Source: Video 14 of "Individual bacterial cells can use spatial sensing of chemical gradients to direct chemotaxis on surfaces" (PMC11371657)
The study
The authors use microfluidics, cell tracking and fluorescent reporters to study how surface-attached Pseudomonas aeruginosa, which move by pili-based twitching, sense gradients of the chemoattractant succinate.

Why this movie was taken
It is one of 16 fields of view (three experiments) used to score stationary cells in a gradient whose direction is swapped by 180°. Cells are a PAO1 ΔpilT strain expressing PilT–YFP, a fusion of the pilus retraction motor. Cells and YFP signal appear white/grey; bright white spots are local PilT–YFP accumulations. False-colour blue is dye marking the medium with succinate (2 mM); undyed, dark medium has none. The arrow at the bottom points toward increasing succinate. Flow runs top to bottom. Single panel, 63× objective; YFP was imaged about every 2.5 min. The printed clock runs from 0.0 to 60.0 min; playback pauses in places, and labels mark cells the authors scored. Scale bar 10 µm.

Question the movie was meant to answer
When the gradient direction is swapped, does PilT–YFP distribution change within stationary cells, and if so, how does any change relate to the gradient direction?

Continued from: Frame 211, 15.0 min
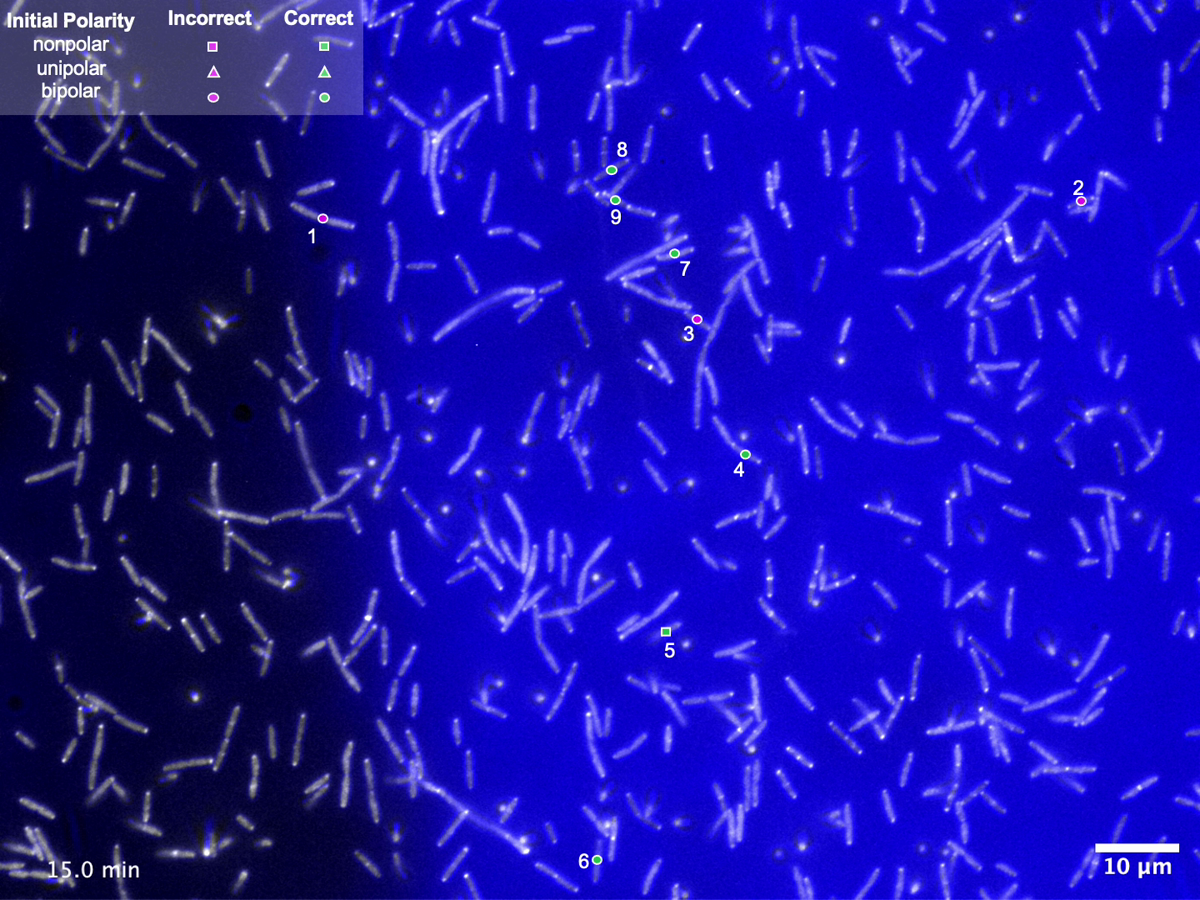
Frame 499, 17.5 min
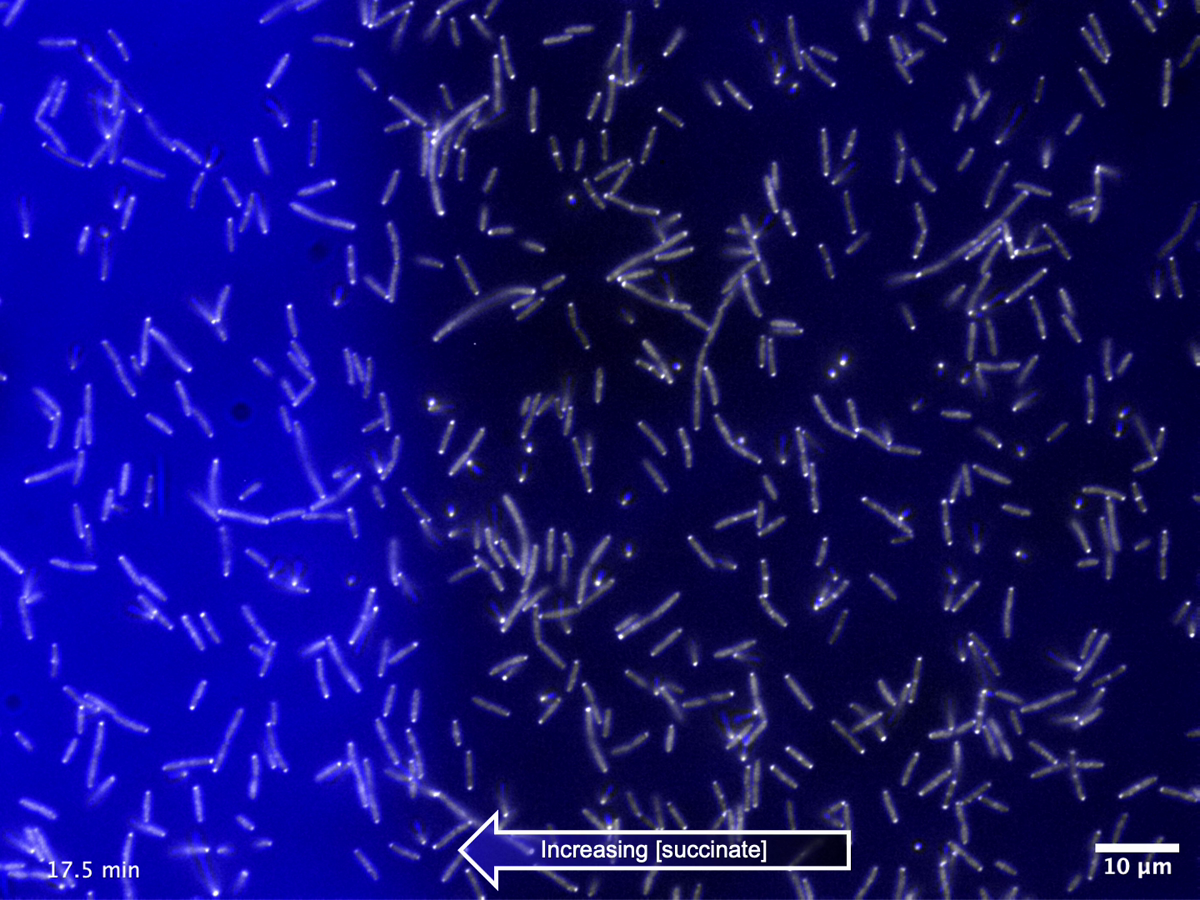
The cells now face a reversed gradient: between 15.0 and 17.5 min the succinate-rich stream changed sides, so the up-gradient pole of each anchored rod has become its down-gradient pole. Most rods, including the T-shaped pair, kept their position, so the swap reversed the cue without turning these cells. Each also met a temporal step: those on the formerly succinate-free side gained succinate, while most scored cells lost it. A directional response should therefore favour up-gradient poles on both sides, whereas a response to concentration change alone need not.

PilT–YFP has not switched to the new up-gradient poles as a group. Polar spots do become crisper, from about 1.5 to 1.85 times the body in rods that can be matched, but they were as crisp at 2.5 min under constant succinate, so focus can account for it. The very bright spot where two rods met is much reduced after they rearranged, favouring overlap.

The scored cells give a first post-swap reading. Cells 1 and 2 are brighter at the new succinate-poor pole, and so is cell 8. Cell 5 now lies flat, with spots at both poles. Cell 4, one half of a constricted pair, is brightest at its old, succinate-poor pole. Cell 6 is mostly hidden by the arrow, so it cannot be followed.

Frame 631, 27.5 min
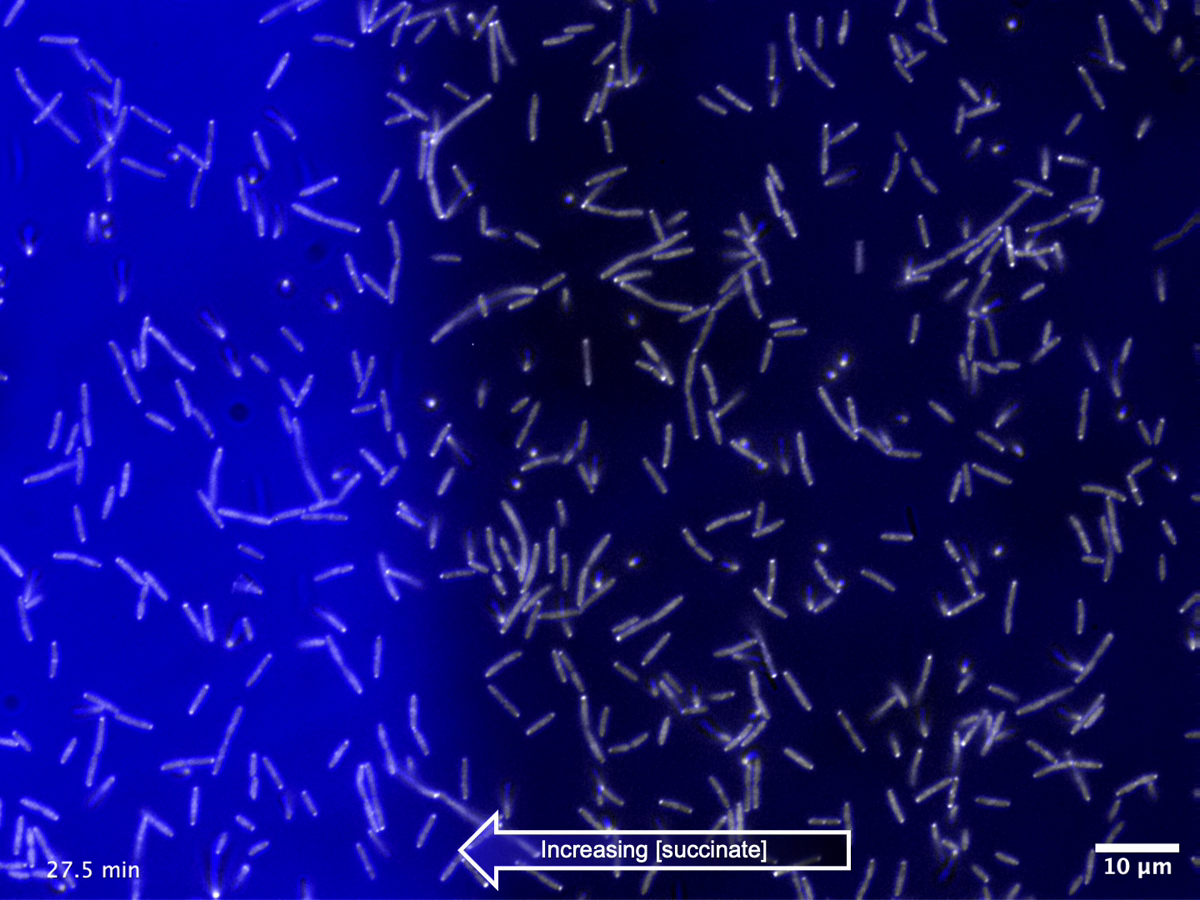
Individual scored rods now redistribute their retraction motor while the reversed gradient stays steady, although the population does not turn as a whole. In cell 8, the succinate-facing pole rises from about 1.0 to 1.5 times the body brightness between 17.5 and 27.5 min while the opposite pole falls from 1.5 to 1.1, reversing its polarity in nearly the same place. In cell 5, the succinate-facing pole peaks at about twice the body at 22.5 min as its partner dims, then fades. Opposite changes at two poles of one cell are hard to produce by focus alone, though a slight tilt could contribute, and both rods also creep by 1 to 2 µm. Cells 1 and 2 instead stay brighter at the succinate-poor pole, matching their incorrect score, and cell 3 swings round, which spoils it as a stationary test. Cell 4 has separated from its sister by 27.5 min, so its succinate-facing pole is newly made.

Across rods lying along the gradient, bright poles still face both ways. Spots fade relative to the body on both sides by 27.5 min, as they did before the swap, so that shared change probably reflects focus.

Unanchored rods keep rearranging: a small group just outside the stream disperses, while the neighbouring fan of rods largely stays. Twitching, flow or detachment could each explain this.

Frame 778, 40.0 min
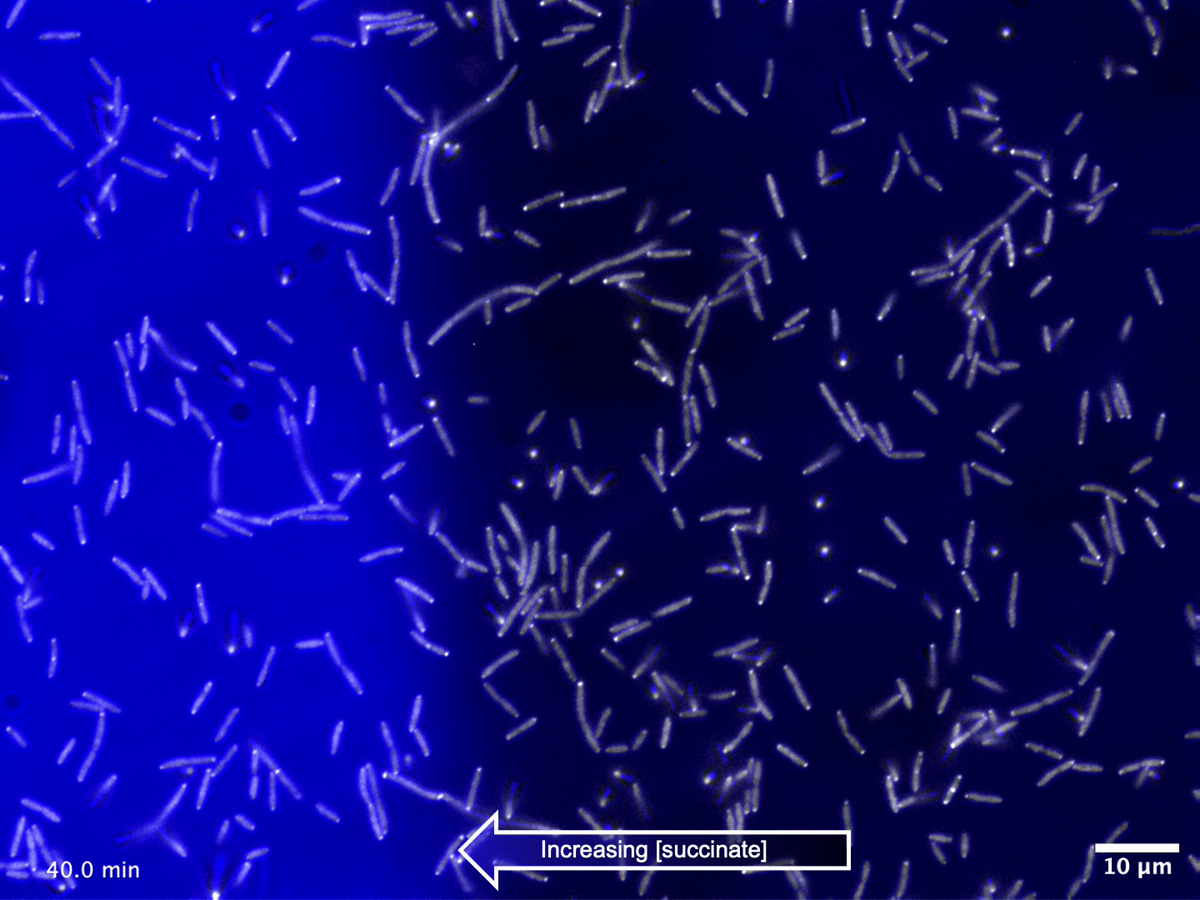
Anchored cells have now had more than 20 min in the reversed gradient, and the balance between poles keeps shifting in single rods without a collective turn. In cell 7, which holds nearly the same place, the two poles were about equal at 27.5 min and the succinate-facing one is now more often the brighter. In cell 4, the pole made by separation from its sister gains a spot and overtakes the old, succinate-poor pole by 37.5 to 40.0 min. Both fit a directional response, but cell 4 fits equally well with a new pole simply maturing after division. Cell 1, close to the stream edge, does the opposite: its succinate-poor pole brightens to about 1.8 times the body at 35.0 to 37.5 min while its succinate-facing pole stays near body level.

Spots in many cells sharpen together at 37.5 min and fade again by 40.0 min. Such shared swings, in rods facing every way, favour focus over a response to succinate. The dye edge barely moves, so the spatial cue persists.

Other rods keep moving on both sides. The V-shaped pair inside the stream edge and much of the fan outside it stay in place, but several rods become stacked side by side near the upstream stream edge, probably through twitching and cell contact, though flow may contribute.

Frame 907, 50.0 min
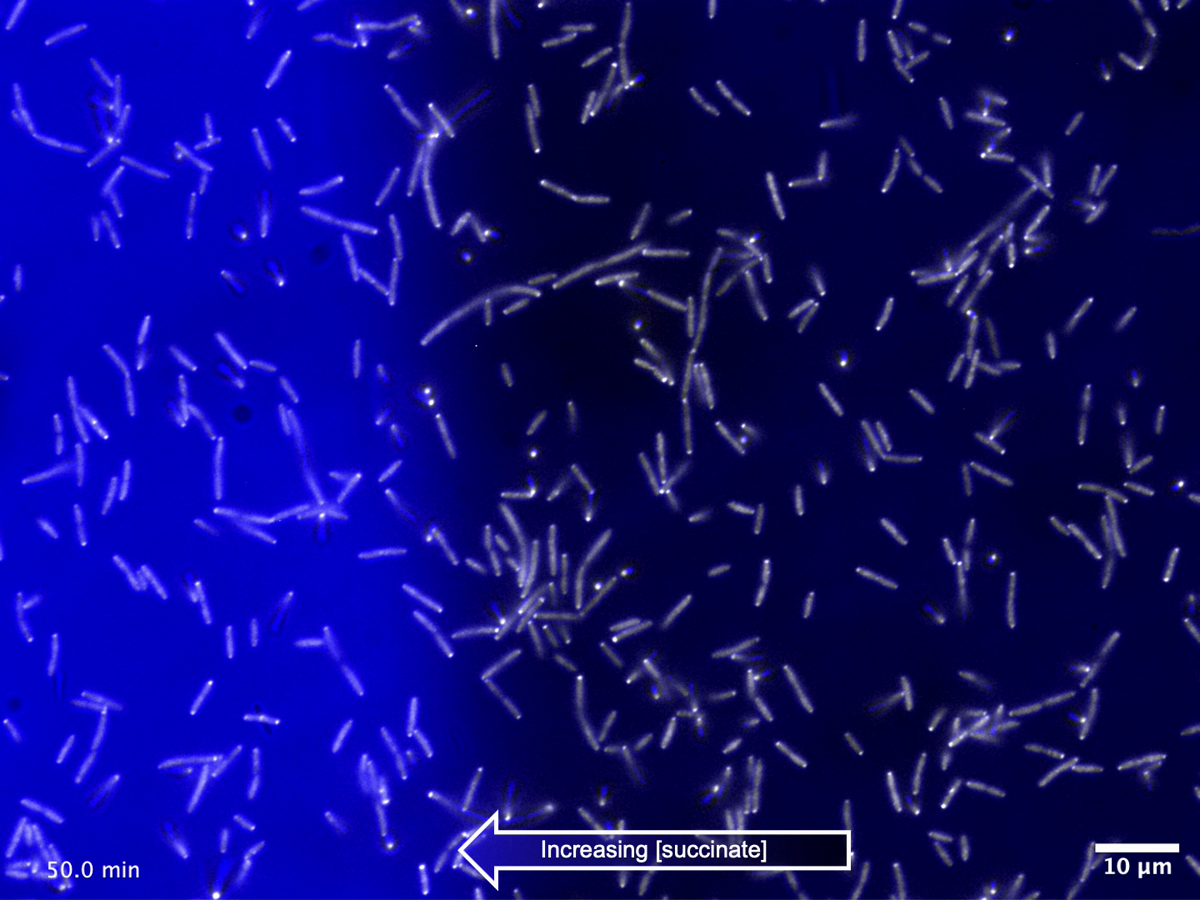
Anchored cells have now spent more than 30 min in the reversed gradient, and their PilT–YFP still shows no collective move to succinate-facing poles, while the dye edge holds nearly steady. Two rods scored correct do carry the brighter spot on that side: cell 7 at 42.5 min, about 1.4 times the body against none at the other pole, and cell 4 at 45.0 and 50.0 min. Cell 4 then slides a few micrometres with this pole in front, as expected if pili pull there, though flow or a neighbour could also move it. Cell 1 keeps its spot at the succinate-poor pole. Any response therefore looks like a modest change of balance that differs between cells.

Attachment looks reversible for others. At the stream edge, the upstream arm of a long branched group moves and blurs while its downstream part remains, consistent with partial release or pivoting about one anchored pole. The side-by-side stack upstream persists at 45.0 min but has broken up by 50.0 min, so those contacts were temporary. A long body with a mid-length spot on the succinate-poor side also bends sharply at that spot by 50.0 min, as two cells joined end to end would. Twitching or flow could drive these changes.

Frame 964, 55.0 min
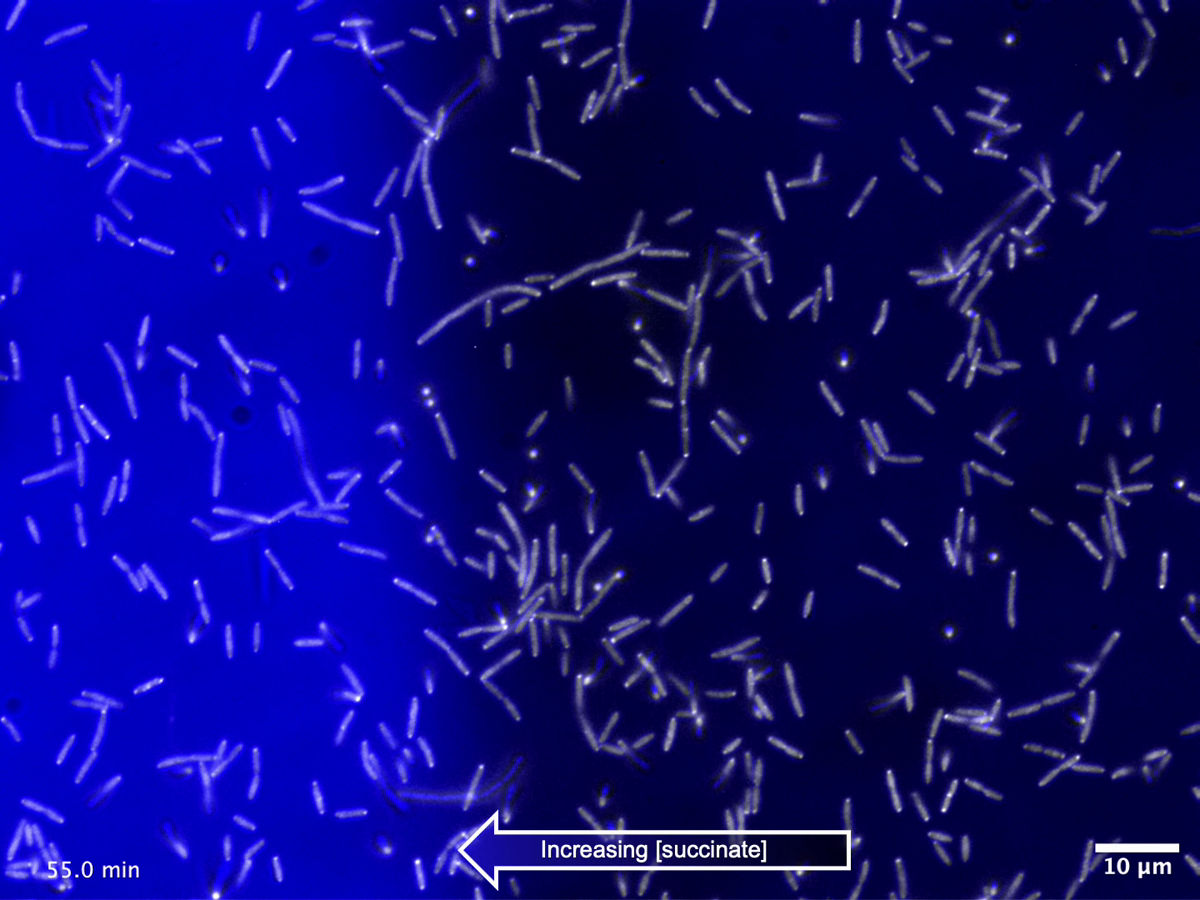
Anchored rods still show no collective PilT–YFP shift toward succinate, although the reversed gradient stays nearly steady to 55.0 min. Most of the fan outside the stream edge remains in place.

Cells are parting and tilting, which changes how some bright spots should be read. The long arm of the V-shaped pair inside the edge shows a clear gap at its narrow middle by 52.5 min, probably two daughters separating. The daughter at the apex then tips up on one pole by 55.0 min: its flat outline goes, a compact spot stays at the apex, and a dark outline remains in the dye. It is still attached, so the arm was not lost, but it can no longer report the balance between poles. One rod has left a three-cell junction on the succinate-poor side. A bright junction deeper in the rich stream vanishes by 52.5 min while most neighbours remain, favouring overlap or a tilted cell over stable PilT recruitment.

Near the downstream stream edge, a long body becomes faint and strongly curved by 55.0 min. It probably lifted partly off the surface, where flow could bend it, but an arriving filament is also possible.

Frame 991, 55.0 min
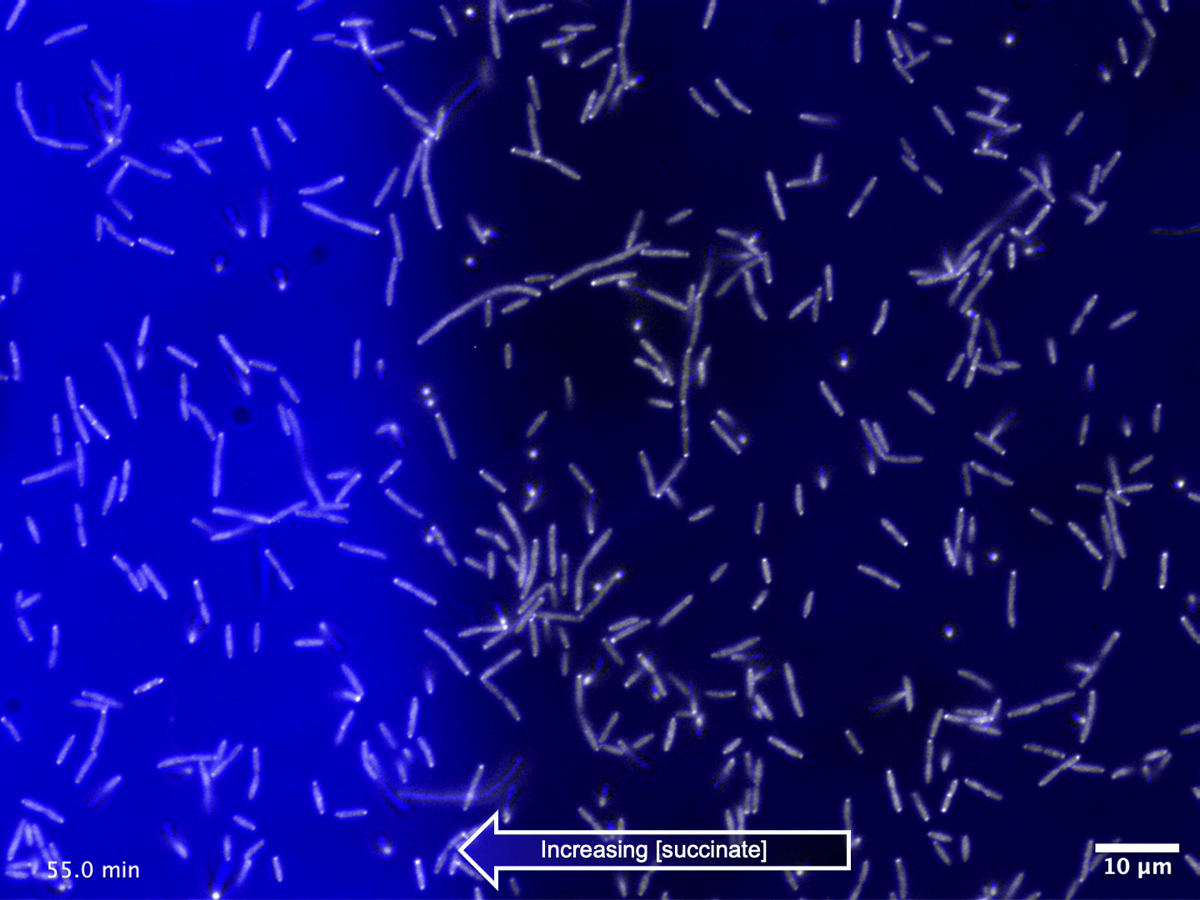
The cells did not change: playback is paused at 55.0 min, so the unchanged PilT–YFP spots add no evidence about whether polarity holds or shifts in the reversed gradient.

The held view does bear on the faint, curved body near the downstream stream edge. Its free end looks doubled, with two offset outlines, while nearby rods lying flat are single and sharp. If the image combines exposures taken one after another, that body probably moved between them, which fits a long cell or chain tethered at one end and swaying in the flow better than a filament settled on the surface. Blur from a body above the focal plane could contribute. Several tilted or upright cells in and below the fan also carry offset shadows beside their bright spots, so their apparent PilT–YFP asymmetry should not be read as polarity. The flat, sharply outlined rods remain the trustworthy reporters.

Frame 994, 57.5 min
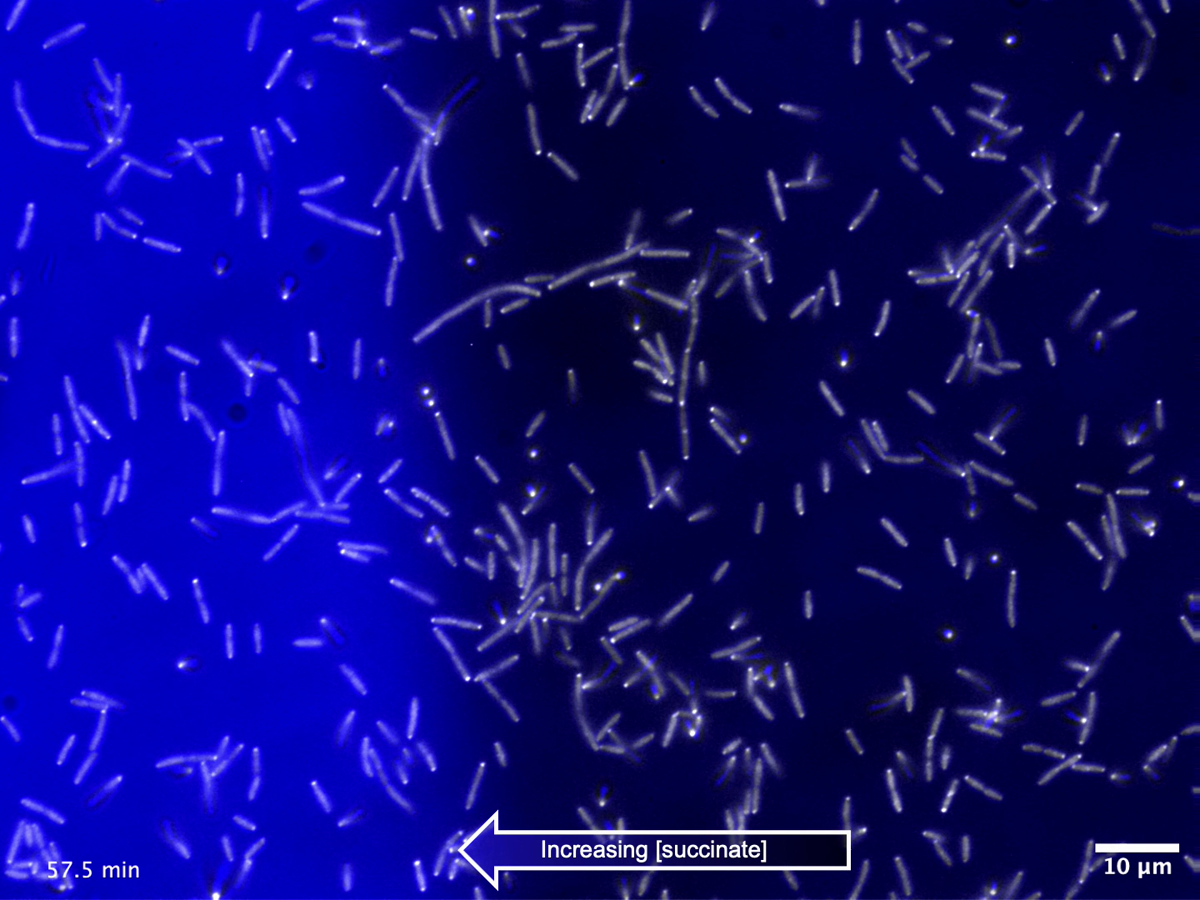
Anchored rods still show no shared PilT–YFP move toward succinate, now about 40 min after the swap. Polar spots look crisper across the field, and they brighten on poles facing different directions. One flat, two-segment rod just outside the stream edge shifts slightly, and the spot at its succinate-poor pole brightens again after dimming at 55.0 min; that pole already carried a clear spot earlier, so this is not a new recruitment there. A nearby rod, newly settled or reoriented, carries spots at both poles. With about seven in ten matched rods sharpening together, focus probably contributes, and a single moving rod cannot show a directional rule.

The faint, curved body near the downstream edge no longer stretches across it, though a sharper rod lies at its former richer-side end. Swinging back or detaching of a loosely held cell or chain fits better than an arriving filament, supporting the earlier tether idea.

Other contacts keep turning over: on the succinate-poor side, one arm of a V-shaped pair gives way to tilted bodies, while its partner stays put.

